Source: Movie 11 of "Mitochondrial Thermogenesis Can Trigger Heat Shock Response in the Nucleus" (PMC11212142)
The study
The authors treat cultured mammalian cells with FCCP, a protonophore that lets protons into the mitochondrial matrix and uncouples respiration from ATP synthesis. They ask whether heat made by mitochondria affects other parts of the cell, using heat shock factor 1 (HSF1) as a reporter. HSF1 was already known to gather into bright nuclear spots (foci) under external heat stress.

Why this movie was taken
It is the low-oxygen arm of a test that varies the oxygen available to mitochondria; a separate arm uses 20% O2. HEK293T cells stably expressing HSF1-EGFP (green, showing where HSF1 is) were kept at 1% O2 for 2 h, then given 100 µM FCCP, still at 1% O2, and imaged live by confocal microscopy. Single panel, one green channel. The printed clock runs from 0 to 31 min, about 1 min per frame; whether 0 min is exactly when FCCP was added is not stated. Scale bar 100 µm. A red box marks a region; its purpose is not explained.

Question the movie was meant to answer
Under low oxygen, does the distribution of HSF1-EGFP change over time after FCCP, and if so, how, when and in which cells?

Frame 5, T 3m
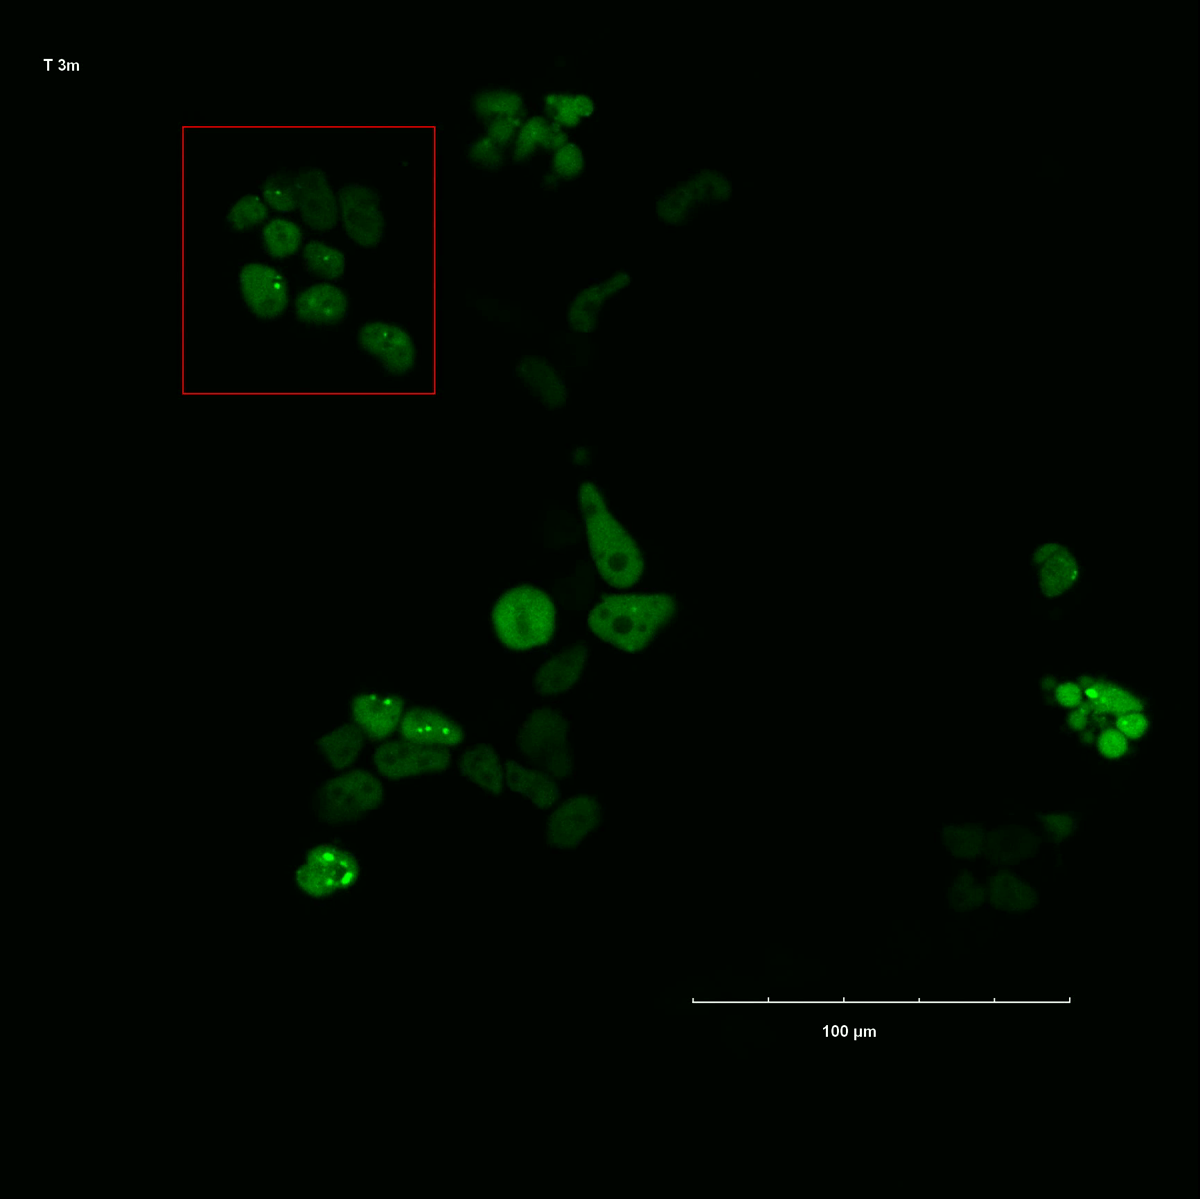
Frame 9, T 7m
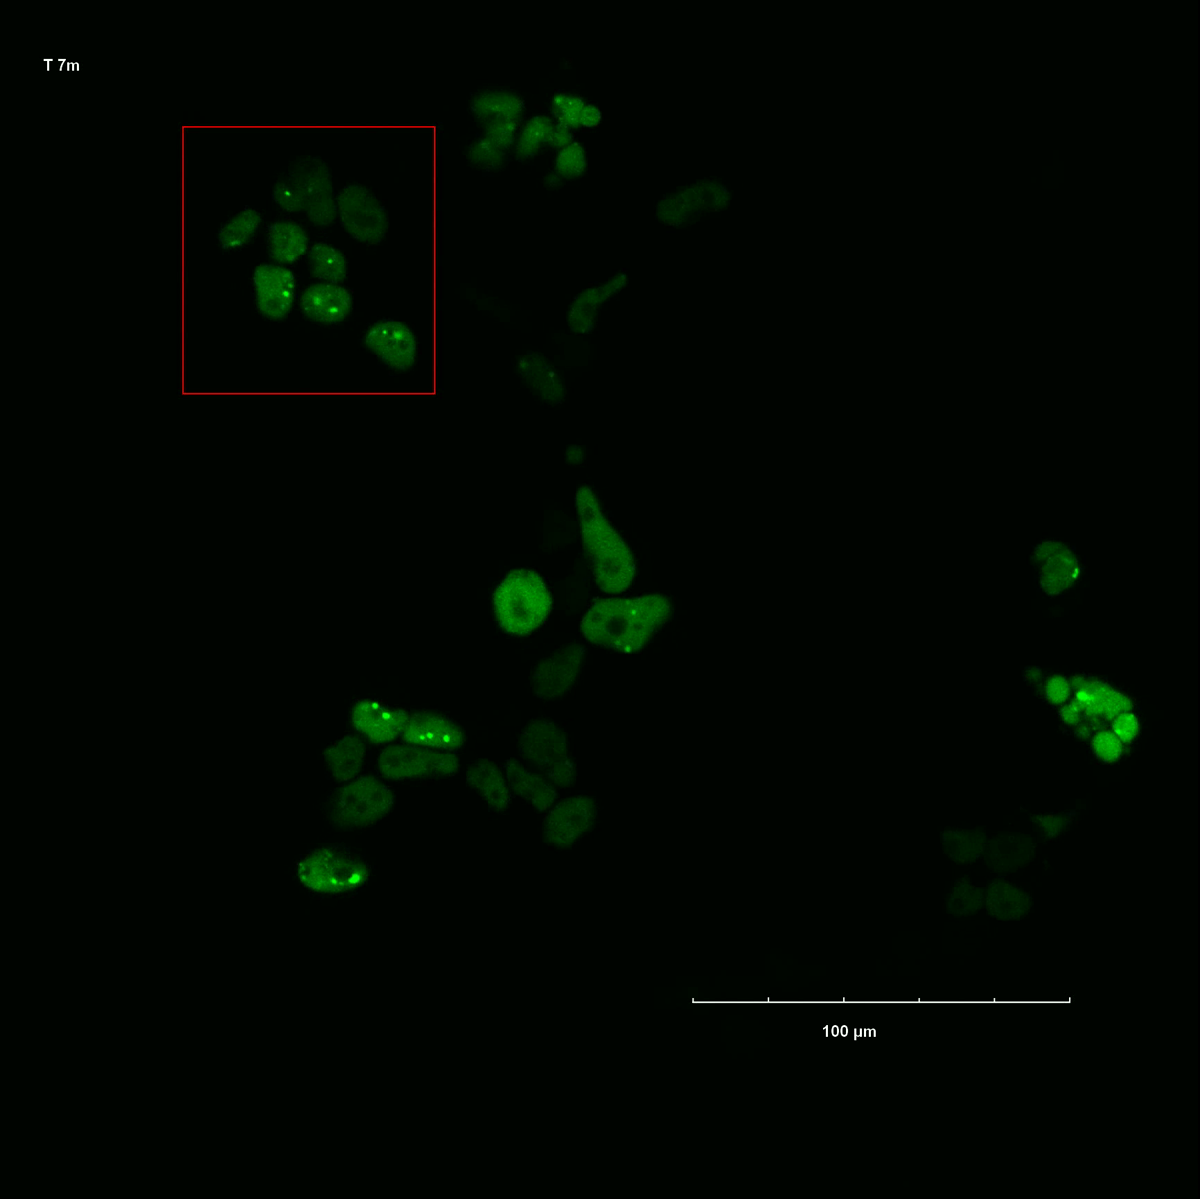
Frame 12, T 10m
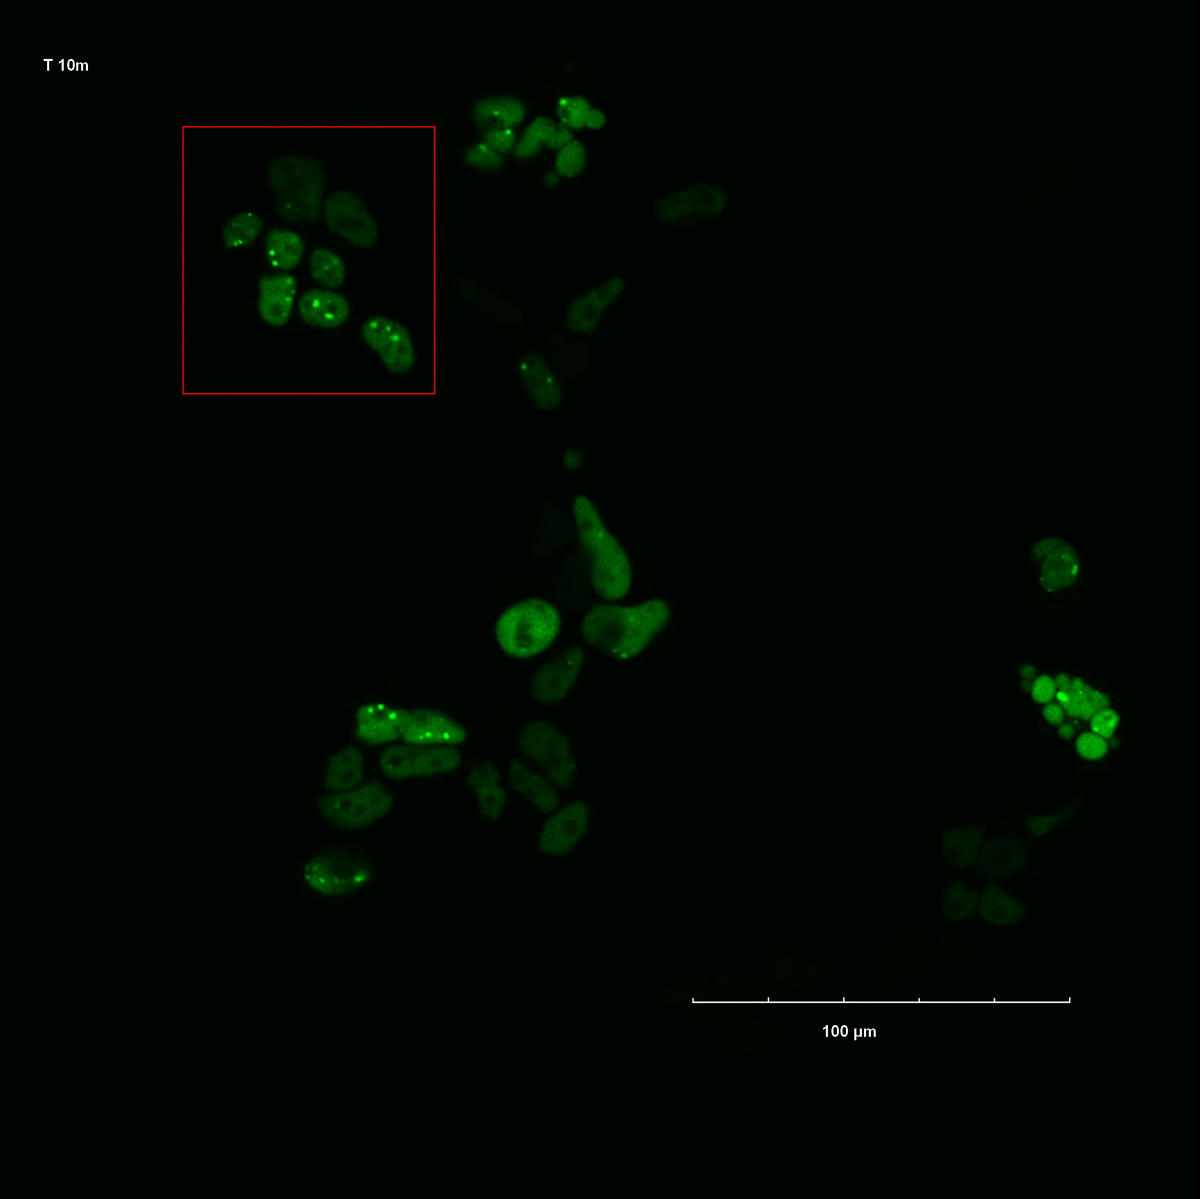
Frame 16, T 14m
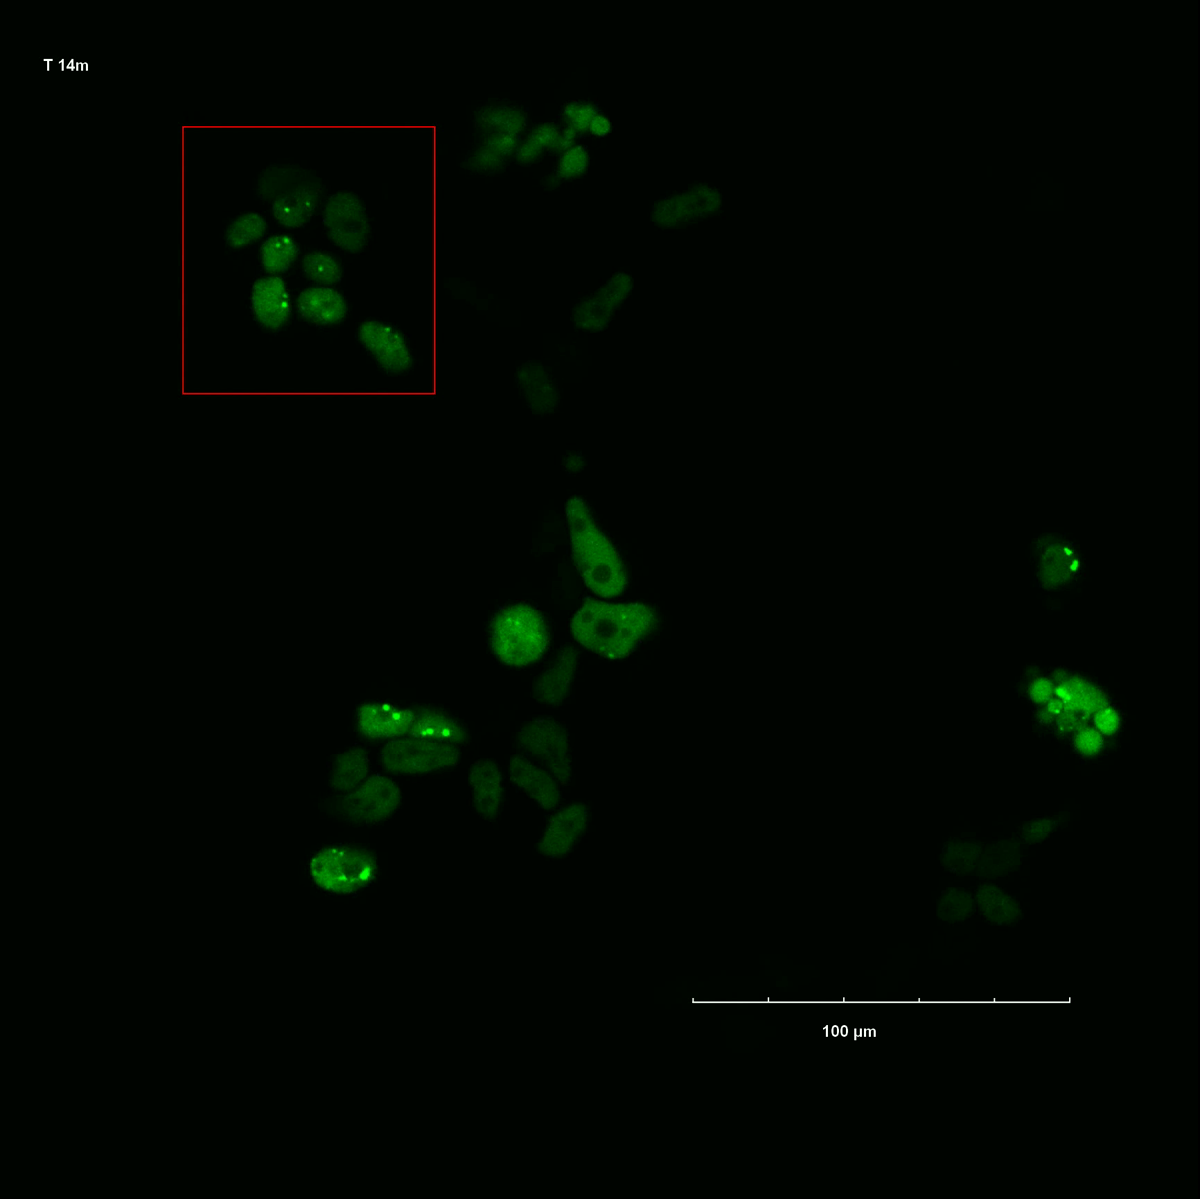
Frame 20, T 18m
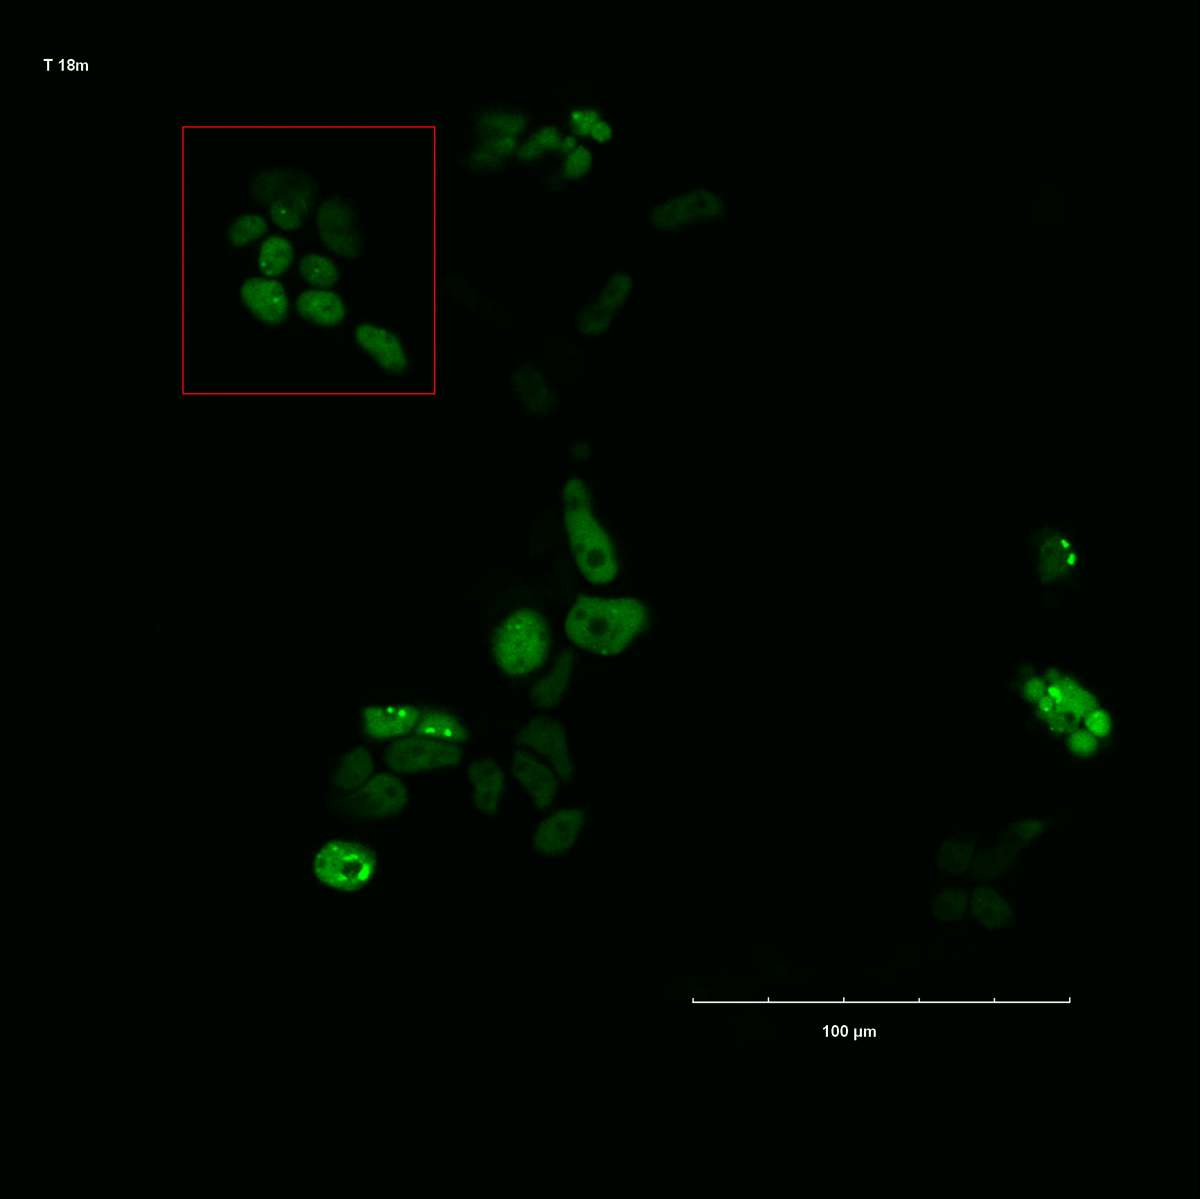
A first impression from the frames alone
HSF1 foci form and then disperse within about 20 min at 1% O2, with no reported FCCP removal. Seen: the boxed nuclei are smooth at 0 min, gain foci by 2-3 min, hold several bright ones at 7-11 min, fade from about 14-18 min and are smooth with nucleolus-like holes at 26-31 min. Their diffuse signal stays visible, so bleaching is a poor explanation. Known: chaperones can remove HSF1 from DNA, and uncoupled respiration needs oxygen. Inference: the response is a pulse rather than a simple block. It could end because cells use up local oxygen or substrate, because FCCP-driven respiration collapses, or because chaperones recapture HSF1. A pulse differs from hypoxia simply preventing activation.

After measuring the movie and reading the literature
Low-oxygen heat-shock spots: a brief, already published pulse
In one movie of human cells at 1% oxygen, the uncoupler FCCP made the stress factor HSF1 gather into spots in 7 of 8 boxed nuclei that faded by about 20 minutes, as the paper itself plots, although at least two nuclei elsewhere in the field kept spots to 27 minutes.

The cause of this pulse cannot be tested from the movies: oxygen, respiration and temperature were not recorded, there is no z-stack, no 1% oxygen vehicle movie and no replicate. What can be checked is the pulse itself, and it is there.

HSF1 gathers into nuclear spots under heat or protein stress. In the boxed colony, nuclei are smooth at 0 min, carry spots by 2-3 min and peak at 11 min, when 7 of 8 nuclei are positive with 1.5 spots each. From 21 min, 0 of 8-9 nuclei have spots in any sampled frame (images). A looser threshold still marks 1-2 nuclei in some late frames. Diffuse fluorescence is constant, so bleaching is excluded. The focal plane jumps between frames 29 and 30, several minutes after the boxed spots had gone.

The pulse is not field-wide. Two bright nuclei outside the box keep spots to 27 min and lose them largely at the focus jump; one dimming, possibly dying cell keeps them to the end. Other outside nuclei were not tracked.

At normal oxygen with FCCP maintained, no pulse appears in 3 of 3 movies: HEK293T rises from 0.09 to 0.92 spots per nucleus by 28 min, and one MCF10A cell and about six U2OS cells keep their spots by eye. The no-drug movie stays at 0.02-0.06, and wash-out takes 0.9 down to 0.1.

The finding is not new. The paper states that 1-2 foci form within 10 min and then disappear within 30 min, shows the same colony and plots the rise and fall.

The best explanation, by inference, is a short burst of uncoupled respiration on residual or newly supplied oxygen. FCCP medium was exchanged by syringe, and the Methods passages found do not mention deoxygenating it. HEK293 mitochondria were reported to warm and then cool as oxygen ran out, but that assay gave no usable result under uncoupler, and the nuclei that keep their spots count against a uniform loss of stimulus. Respiratory collapse, slow focus drift and chaperone recapture remain possible.

One caveat on the published comparison: by eye, the normoxia curve in Figure 4C matches the U2OS series in Figure 3C, which the text cites, while the hypoxic cells are HEK293T. In-plane counts in the 20% oxygen HEK293T movie are far lower than about 20 per cell, and early strict counts do not exceed the hypoxic box. But brighter normoxic nuclei come close at the loose threshold and later surpass it, and the hypoxic field outside the box is weak. Whether low oxygen weakens the onset or only shortens the response is therefore undecided.

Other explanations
1. FCCP-driven respiratory collapse or ATP/substrate depletion without oxygen exhaustion (about 20%; untested). For: 100 uM is high, and FCCP can inhibit oxygen consumption (PMC11216929, abstract only). Against: the same dose at 20% O2 gives rising foci.
2. Chaperone recapture as main cause (about 10%; no HSP70 test). For: Hsc70/DnaJB1 remove HSF1 from DNA in vitro. Against: no attenuation by 29 min in normoxic HEK293T or over about 50 min of FCCP in the one MCF10A cell. It may be the removal step once the stimulus ends.
3. Focus drift or nuclear movement (about 15%; no z-stack). For: one plane, mobile nuclei, a real plane jump that accounts for at least part of the late loss in the outside pair. Against: foci in several boxed nuclei fade gradually before the jump, nuclei stay sharp, and strict-threshold foci do not reappear after it.
4. Medium-exchange pulse or FCCP loss from the medium (about 5%). For: no 1% O2 vehicle movie. Against: foci persist under the drug at 20% O2.
5. Photobleaching: rejected, diffuse signal constant.

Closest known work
PMC11212142 (source, opened): the same cells and the same pulse, shown and plotted. Left as new: only that at least 2 nuclei outside the box keep foci to 27 min, a minor unreplicated detail.
PMC5784887 (opened at passages): HEK293 mitochondria warm, then cool on oxygen exhaustion. Same oxygen-limited idea; differs in using a temperature probe, not HSF1, and giving no readable result under uncoupler.
PMC7360973 (opened at passages): Hsc70/DnaJB1 unload HSF1 from DNA in vitro. Same possible removal step; no hypoxia or uncoupler.
PMC11216929 (abstract only): FCCP can inhibit oxygen consumption; bears on rival 1.
PMC9823591 (abstract only): isolated brain mitochondria release heat after CCCP; supports the heat source only.

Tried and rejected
Bleaching (box median constant). The focus jump as cause of box dispersal (6-7 min too late). The loose threshold for normal-oxygen fields: it scores about 0.4-0.6 false foci per nucleus in no-drug movie 5; the strict one scores 0.02-0.06 there and still finds the visible foci in movie 6. Late counts of 9-13 'foci' in one outside nucleus are mostly nucleolar-edge texture, so late whole-field averages were not used. Bright fragmented debris cells, spotted from frame 1, were excluded.

